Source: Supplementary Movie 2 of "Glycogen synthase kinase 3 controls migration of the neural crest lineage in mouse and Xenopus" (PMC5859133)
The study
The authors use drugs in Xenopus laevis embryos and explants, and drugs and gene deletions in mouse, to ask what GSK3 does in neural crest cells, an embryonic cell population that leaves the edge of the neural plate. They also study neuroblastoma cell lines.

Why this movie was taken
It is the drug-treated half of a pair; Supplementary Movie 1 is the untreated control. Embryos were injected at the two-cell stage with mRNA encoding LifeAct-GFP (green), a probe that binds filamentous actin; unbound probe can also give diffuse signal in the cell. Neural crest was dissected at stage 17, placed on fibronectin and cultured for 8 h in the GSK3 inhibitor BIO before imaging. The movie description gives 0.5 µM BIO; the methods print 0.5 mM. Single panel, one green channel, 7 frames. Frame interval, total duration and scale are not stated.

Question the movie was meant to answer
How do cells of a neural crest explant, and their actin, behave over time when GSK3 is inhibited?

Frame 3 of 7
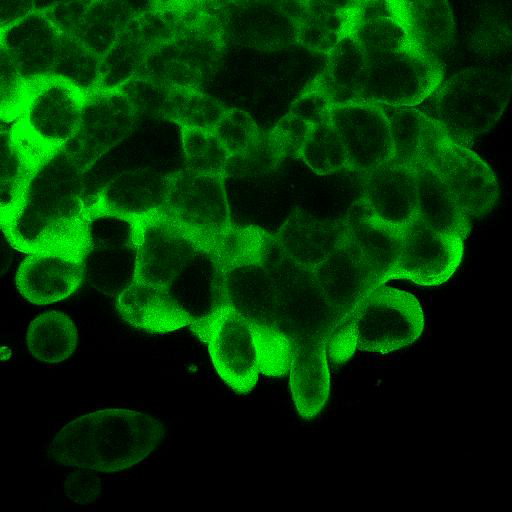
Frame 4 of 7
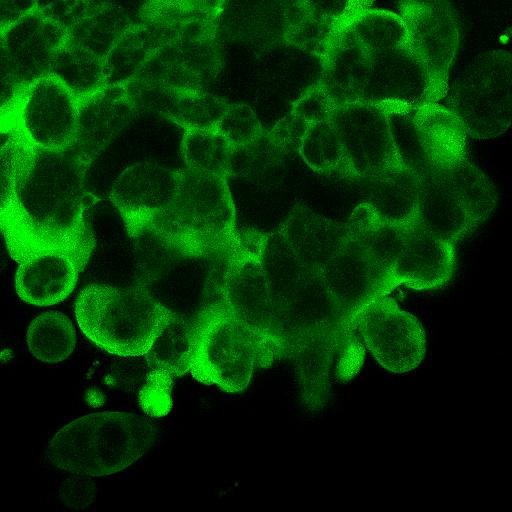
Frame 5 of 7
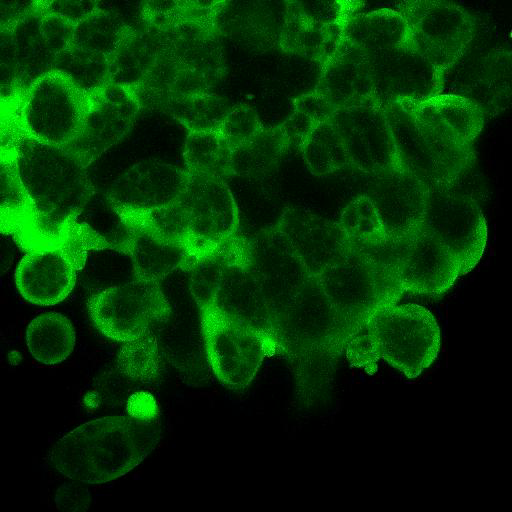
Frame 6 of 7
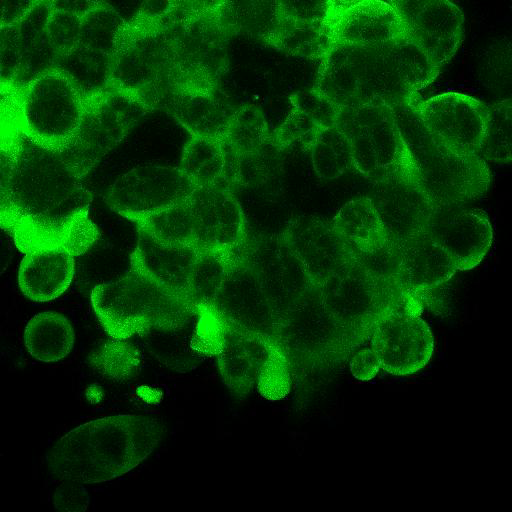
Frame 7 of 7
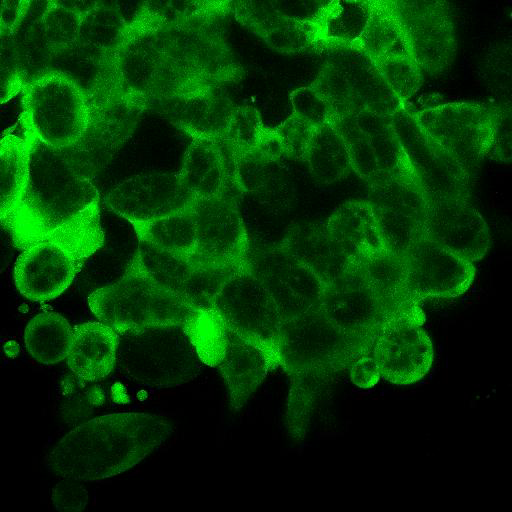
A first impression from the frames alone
Several edge cells converge on a round, rimmed form with distinct dark inclusions, which may be vacuoles and not only yolk. Frames: the oval cell under the brightest patch and the formerly tapered cell have few clear inclusions in frames 1 to 3 but show discrete dark holes by frames 4 to 7. The small cell by the free sphere looks the same in frame 7. Known: yolk platelets exclude probe, but GSK3 inhibition has been reported to increase macropinocytosis in other cells, including Xenopus. Inference: some holes could be drug-induced macropinosomes or vacuoles, a response the migration question does not consider. Rotation of yolk into the plane is the simpler explanation, and foamy interior cells are already present in frame 1.

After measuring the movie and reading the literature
Dark spots in rounded cells: probably stored yolk
In a drug-treated clump of frog neural crest cells one edge cell of three named really does round up and show new dark holes, but such holes are present from the first frame and in untreated cells, so stored yolk coming into view is the likelier, though untested, explanation.

What the dark holes contain cannot be decided from this movie: there is no yolk label, transmitted light, z-stack or dextran. The first reader's shared change also holds for only 1 of 3 named cells.

That one cell is real. The tapered edge cell rounds up, its traced aspect ratio falling from about 1.7 to 1.1, and clear holes appear in frames 6 and 7. Deepest contrast rises from 0.13-0.16 in frames 1-3 to 0.25 in frame 7; noise gives at most two weak spots, and implanted holes are recovered in the early frames. But the path is uneven (2, 3, 1, 9, 1, 4, 6), and the sampled interior brightens from about 29 to 78 as a large dark mass disappears, as it would if another level of the cell were being viewed. The oval cell is already rimmed and holed in frames 1 and 2. The small body, if the track is right, has large holes in frame 4, blurs, then shows holes again.

Frog embryonic cells still carry yolk platelets, which exclude the probe; this is established knowledge. It fits the foamy cells of frame 1, the lack of a field-wide rise (Spearman -0.07) and the dark inclusions in untreated frog cells. One control cell followed for 11 frames varied from 3 to 7 spots and 0.16 to 0.30 in depth, so such change needs no drug.

Two results go the other way. Spot density averages 1.01 with BIO against 0.70 in control, with 4 of 7 BIO frames above every control frame. Flat and compact cells are not sectioned alike, and the detector misses many holes, so this is weak, but it is not nothing. And mouse cells, which lack yolk platelets, look more granular in the BIO brightfield movie than in its control, by eye, one movie each. GSK3 inhibitors are reported to increase macropinocytosis in cultured cells. I therefore leave vacuoles at about 12%, and dying or detaching cells at 9%.

Rounding with poor dispersal is known in living PTK7-depleted frog neural crest. The source paper reports reduced spreading and lost lamellipodia but not inclusions, and the stills named for this movie are absent from its Supplementary Fig. 2.

I commit to yolk brought into view by rounding, turning or focus, about 78%. Seen: one cell rounds and shows holes. Untested: what the holes are, and whether BIO causes them. Dextran with transmitted light and a z-stack, in BIO and control, would decide.

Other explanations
1. BIO-induced macropinosomes or vacuoles, about 12%. For: GSK3 inhibition is reported to increase macropinocytosis in cultured cells; higher spot density in the BIO movie; more granular mouse cells with BIO, though these are small refractile granules of unknown kind, one movie each, uncounted. Against: no rise over time, holes in untreated frog cells, no cup or ring seen forming; drug on for 8 h before frame 1.
2. Vacuolation or fragmentation of dying or detaching cells, about 9%. For: rounded form, bright fragments beside the small body in frames 4-7. Against: no death marker; fragments and round bodies also in control; round neural crest cells can be alive.
3. Noise or compression, about 1%. Against: noise null, and frame 7 depth 0.25.
Change of focus or cell height is part of the preferred explanation and was not separated from true turning.

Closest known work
PMC4683079 (opened by passages) is nearest for the seen part: frog neural crest explants in which PTK7-depleted cells become roundish, disperse poorly and may bleb while alive. Same: cell type, assay, rounding. Differs: gene, not GSK3; no inclusions in the passages read.
PMC11139033 (opened) is nearest for the idea: states that GSK3 inhibitors increase macropinocytosis (LiCl, citing earlier work); dextran uptake shown in SW480 cells; frog work at the 32-cell stage. Differs: no neural crest, no BIO.
PMC10615368 (opened): PMA with Wnt3a or LiCl; dextran uptake in 3T3 and SW480 cells; frog embryos. Differs likewise.
PMC8553573 (opened): LifeAct-GFP frog mesoderm explants; no yolk passage found.
Left as new: only the untested possibility of vacuoles in BIO-treated neural crest. Yolk exclusion of probe rests on established knowledge; I opened no paper that shows it.

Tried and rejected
Whole-field counting gave no rise but has low recall; the BIO excess may reflect cell shape and section and is reported, not explained. The first per-cell count put false spots in the plain sphere (up to 6 at the loosest threshold); replaced by an edge-excluded version with noise null and implants. Convergence of three cells rejected: 1 of 3. Mouse granules were judged by eye only. Rates and micrometres not given: interval and scale are missing. Four searches found no direct paper on yolk platelets in these cells.

